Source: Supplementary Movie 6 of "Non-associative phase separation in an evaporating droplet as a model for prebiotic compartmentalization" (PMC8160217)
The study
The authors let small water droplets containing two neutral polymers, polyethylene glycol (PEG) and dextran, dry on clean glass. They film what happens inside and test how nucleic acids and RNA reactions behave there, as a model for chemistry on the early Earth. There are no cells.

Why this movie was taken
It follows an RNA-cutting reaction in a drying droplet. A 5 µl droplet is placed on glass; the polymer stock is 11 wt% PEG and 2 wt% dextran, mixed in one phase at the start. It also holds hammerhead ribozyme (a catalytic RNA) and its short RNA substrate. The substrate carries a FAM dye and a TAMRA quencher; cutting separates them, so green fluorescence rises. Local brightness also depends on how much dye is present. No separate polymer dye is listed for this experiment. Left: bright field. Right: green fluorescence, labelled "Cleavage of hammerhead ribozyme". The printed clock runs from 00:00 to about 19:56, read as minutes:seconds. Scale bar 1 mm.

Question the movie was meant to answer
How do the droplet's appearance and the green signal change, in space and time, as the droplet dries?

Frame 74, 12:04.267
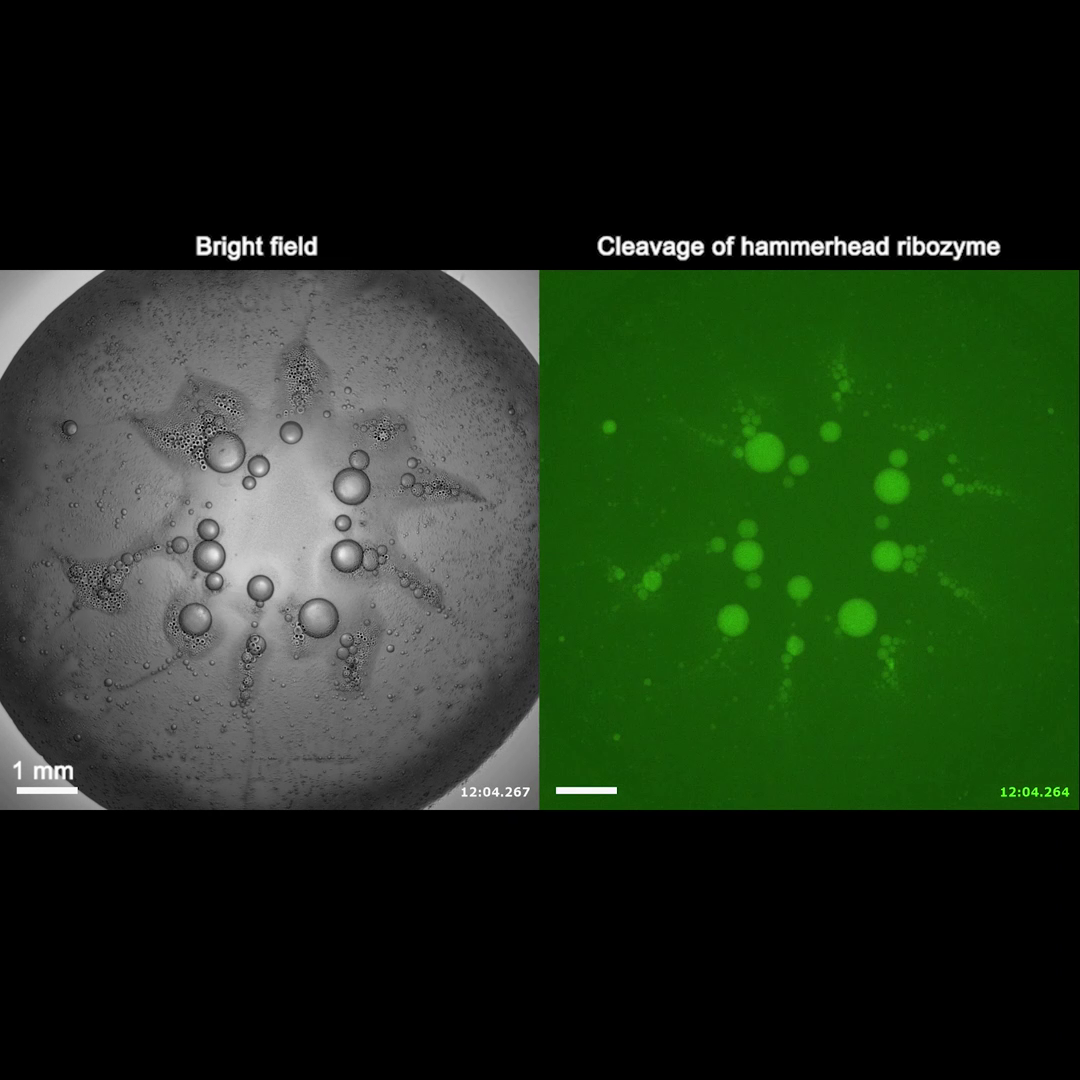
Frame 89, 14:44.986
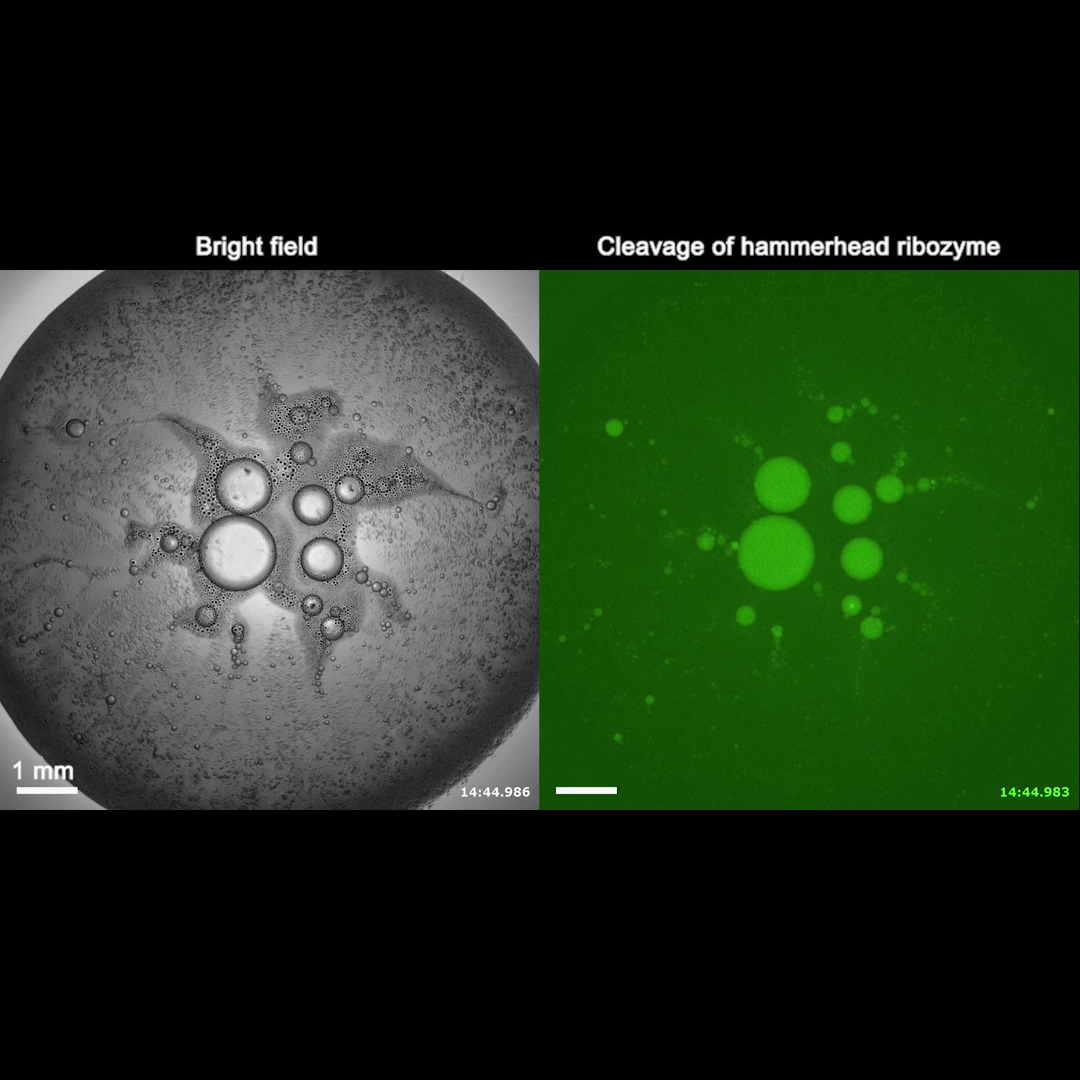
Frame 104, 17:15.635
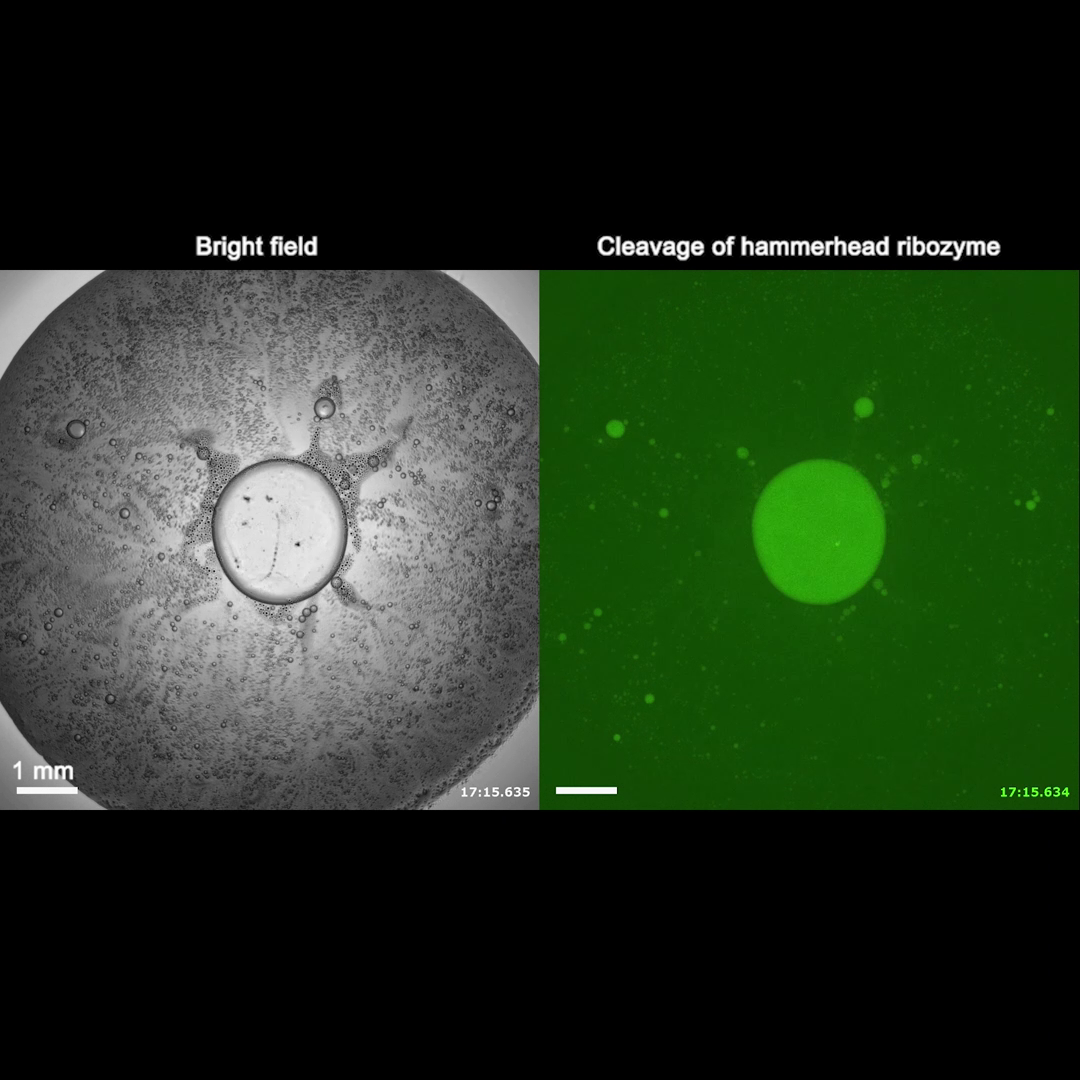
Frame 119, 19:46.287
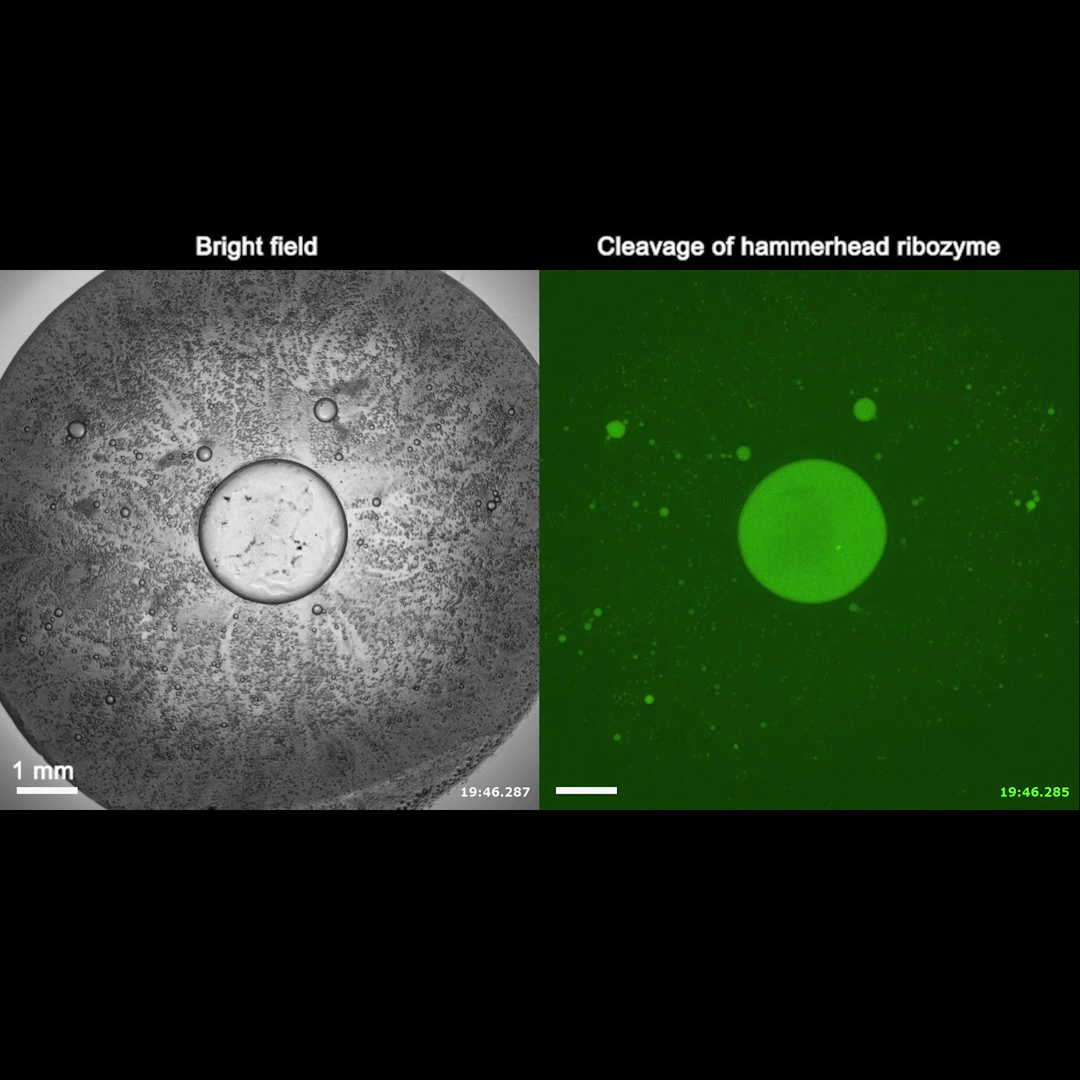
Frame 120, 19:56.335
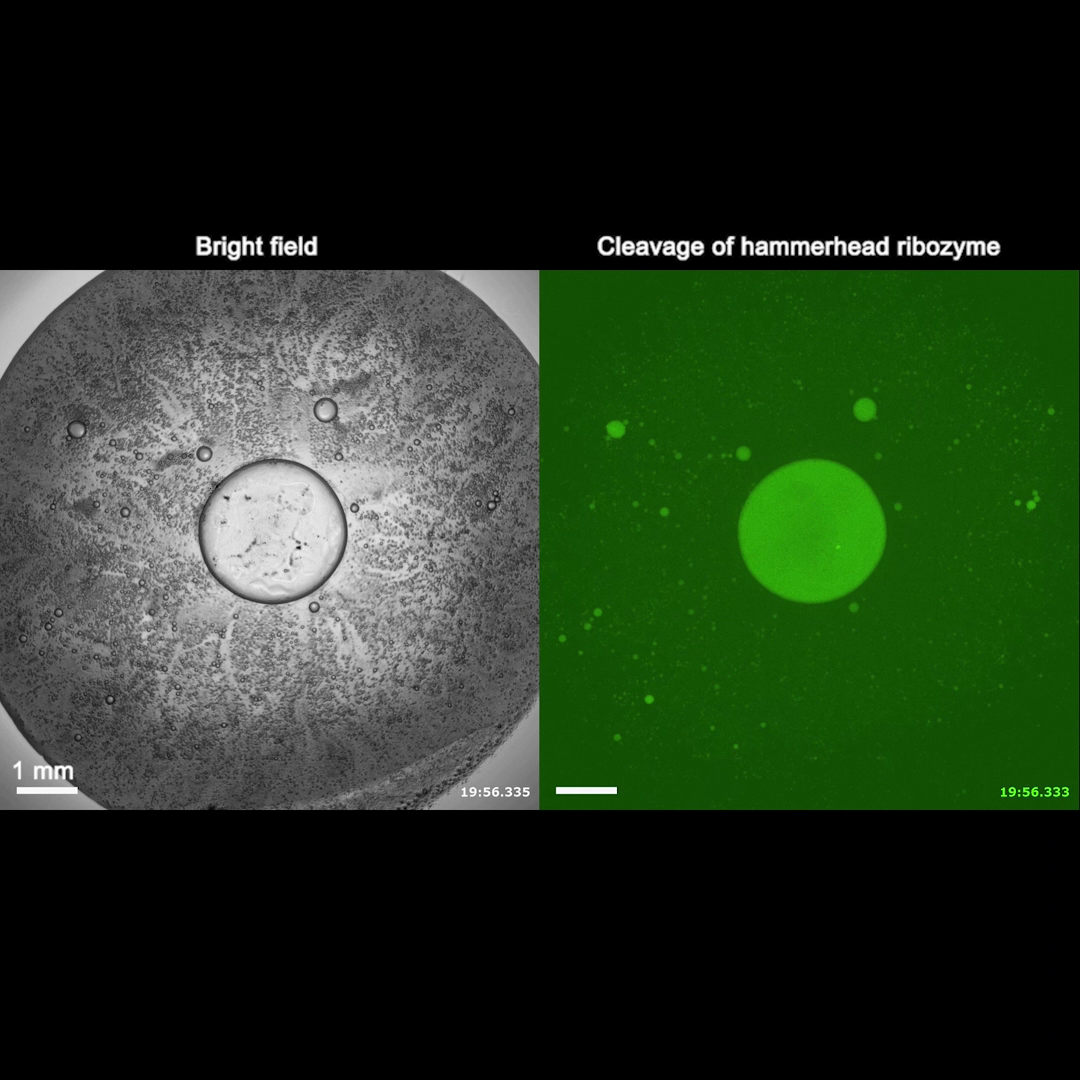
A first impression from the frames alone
A second, late wave of fine demixing produces droplets with little FAM. Seen: after the first wave of FAM-enriched droplets, the outer liquid looks relatively smooth at 12:04. It fills with dense fine flecks by 13:34-14:45, and these persist and coarsen to the end with little FAM, while the large compartments stay clear inside. Established: further water loss moves PEG/dextran mixtures deeper into the two-phase region. Inference: RNA and much of the dextran may already have been swept away, so timing and place of birth would decide RNA content. Alternatives are droplets too thin to show FAM, or another precipitate such as PEG- or salt-rich solids.

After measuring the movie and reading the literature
Late fine specks fill the drying outer film
Near dryness, the outer film of this one droplet fills from the rim inward with tiny specks that stay where they appear; they carry little RNA-dye signal, but whether they hold less RNA per volume or are only thinner cannot be told from this movie.

The needed test, RNA per volume in early and late specks, cannot be run: no height, polymer label or polarised light exists for this droplet. What follows concerns one droplet.

When a PEG-dextran droplet dries, dextran-rich droplets form near the rim, take up nucleic acid and are carried inward to fuse. The reader saw a second event: fine flecks filling the outer liquid late, with little FAM.

The late wave is real. Near the rim, dark-fleck area rises from 4.5% at frame 60 to 22% at frame 90; at 3.2 mm from the centre it dips to 8% and later reaches 31%. The wave thus advances from the rim. The specks stay put: outer texture becomes nearly fixed between frames, correlation 0.96, and zooms agree. The starting film was not smooth; 8-13% was already flecked.

Little FAM is also right as a brightness statement. Matched by bright-field width, FAM contrast drops from 2.2% at frame 28 to 0.2% at frame 98, and at the end only 8.2% of 1,317 flecks exceed a control threshold that chance passes 5% of the time. But FAM is not absent: the fleck average is 1.90 counts against 0.04 at rotated positions, and outer FAM spots rise from 133 to 337 between frames 90 and 120. A film holding roughly 10 um of solids allows only thin droplets, so dimness does not require RNA loss (estimate, untested).

Other movies divide. Movie 5 repeats a flecked outer zone, mostly dark in green, by eye. Movie 1, a dextran-rich recipe, gains dextran-labelled specks late, 1 to 84. Movie 2, the nearer recipe, loses them, 100 to 27. So 2 of 5 support a late wave, one of them only loosely. In Movie 3 the outer film keeps dextran tracer at 34-15% of the centre but DNA at 5-2%, which fits the reader's idea, though the short tracer should partition weakly.

The source paper has the mechanism: Supplementary Fig. 1 says droplets pin in the thin film and fuse with droplets newly nucleated there. Fig. 5b and Supplementary Fig. 11 picture the flecks. The no-ribozyme series, Supplementary Fig. 12, was not opened. The nearest other paper reports dextran domains forming again during drying.

Verdict: probably thin-film demixing of a known kind, reaching further inward than the source describes. Solids may contribute. RNA-poor late droplets remain possible, about one in five, and unproven.

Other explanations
1) Late droplets truly RNA-poor (the reader's). For: the drop in width-matched FAM contrast; in Movie 3 at frame 450 the film at r 40-70 px keeps FITC-dextran at 34-15% of the centre (77-35 of 228) but Cy5-DNA at 5-2% (9-3 of 173). Against: that is film, not flecks; DNA, not RNA; a 4 kDa tracer that should partition weakly; FAM spots rise to 337 here. About 0.25.
2) PEG- or salt-rich solids or surface relief. For: rim deposit from about frame 70 and a sharp-edged patch at lower right at frames 118-120; FAM-negative holes late in Movie 5; Movie 2's lack of a dextran rise; most flecks lack resolvable FAM. Against: gradual appearance and FAM-positive mean. Facets could not be resolved at about 17 um per pixel. About 0.25 for a major share.
3) Leftover first-wave droplets becoming visible. For: 8-13% fleck area beforehand. Against: mid-zone area triples. About 0.15.
4) Focus artefact. Against: gradual radial advance and parallel gain in FAM spots. About 0.05.
Rivals overlap, so the figures need not sum to one.

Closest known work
PMC8160217 (source, opened), nearest: same system; reports late nucleation in the thin rim film and pinning. Left as new: in this one droplet the flecks extend from the rim to about 2.7 mm from the centre as a wave, with a measured low FAM signal.
PMC8954583 (opened, keyword passages): drying dextran-PEG droplets; after 176 s dextran again accumulates into an inner ring of domains. Differs: 0.1-1 wt% polymer, no nucleic acid, ring rather than fleck field.
Not opened, abstracts only: PMC4141154 (RNA exchanges rapidly between PEG/dextran phases, which argues against lock-out while the film is fluid); PMC7592044 (drying of charged coacervates); PMC10847435 (coupled phase separations in an evaporating droplet).

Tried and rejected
- Object segmentation merges after frame 98; later rows discarded and replaced by fleck minima with rotated controls. By frame 98 some objects are clusters, which weakens its width matching.
- At late frames rotated control points often land on other flecks (about 28% of area), so the 8.2% against 5% test is diluted.
- Whole-field bright-field/FAM registration was weak and unstable after frame 76.
- A check returned no output.
- Movie 3 compartment detection failed at frames 240 and 300; only 360-450 used.
- Movie 1 counts before frame 80 depend on moving lobes.
- Concentration in early against late droplets could not be computed: heights are unknown.

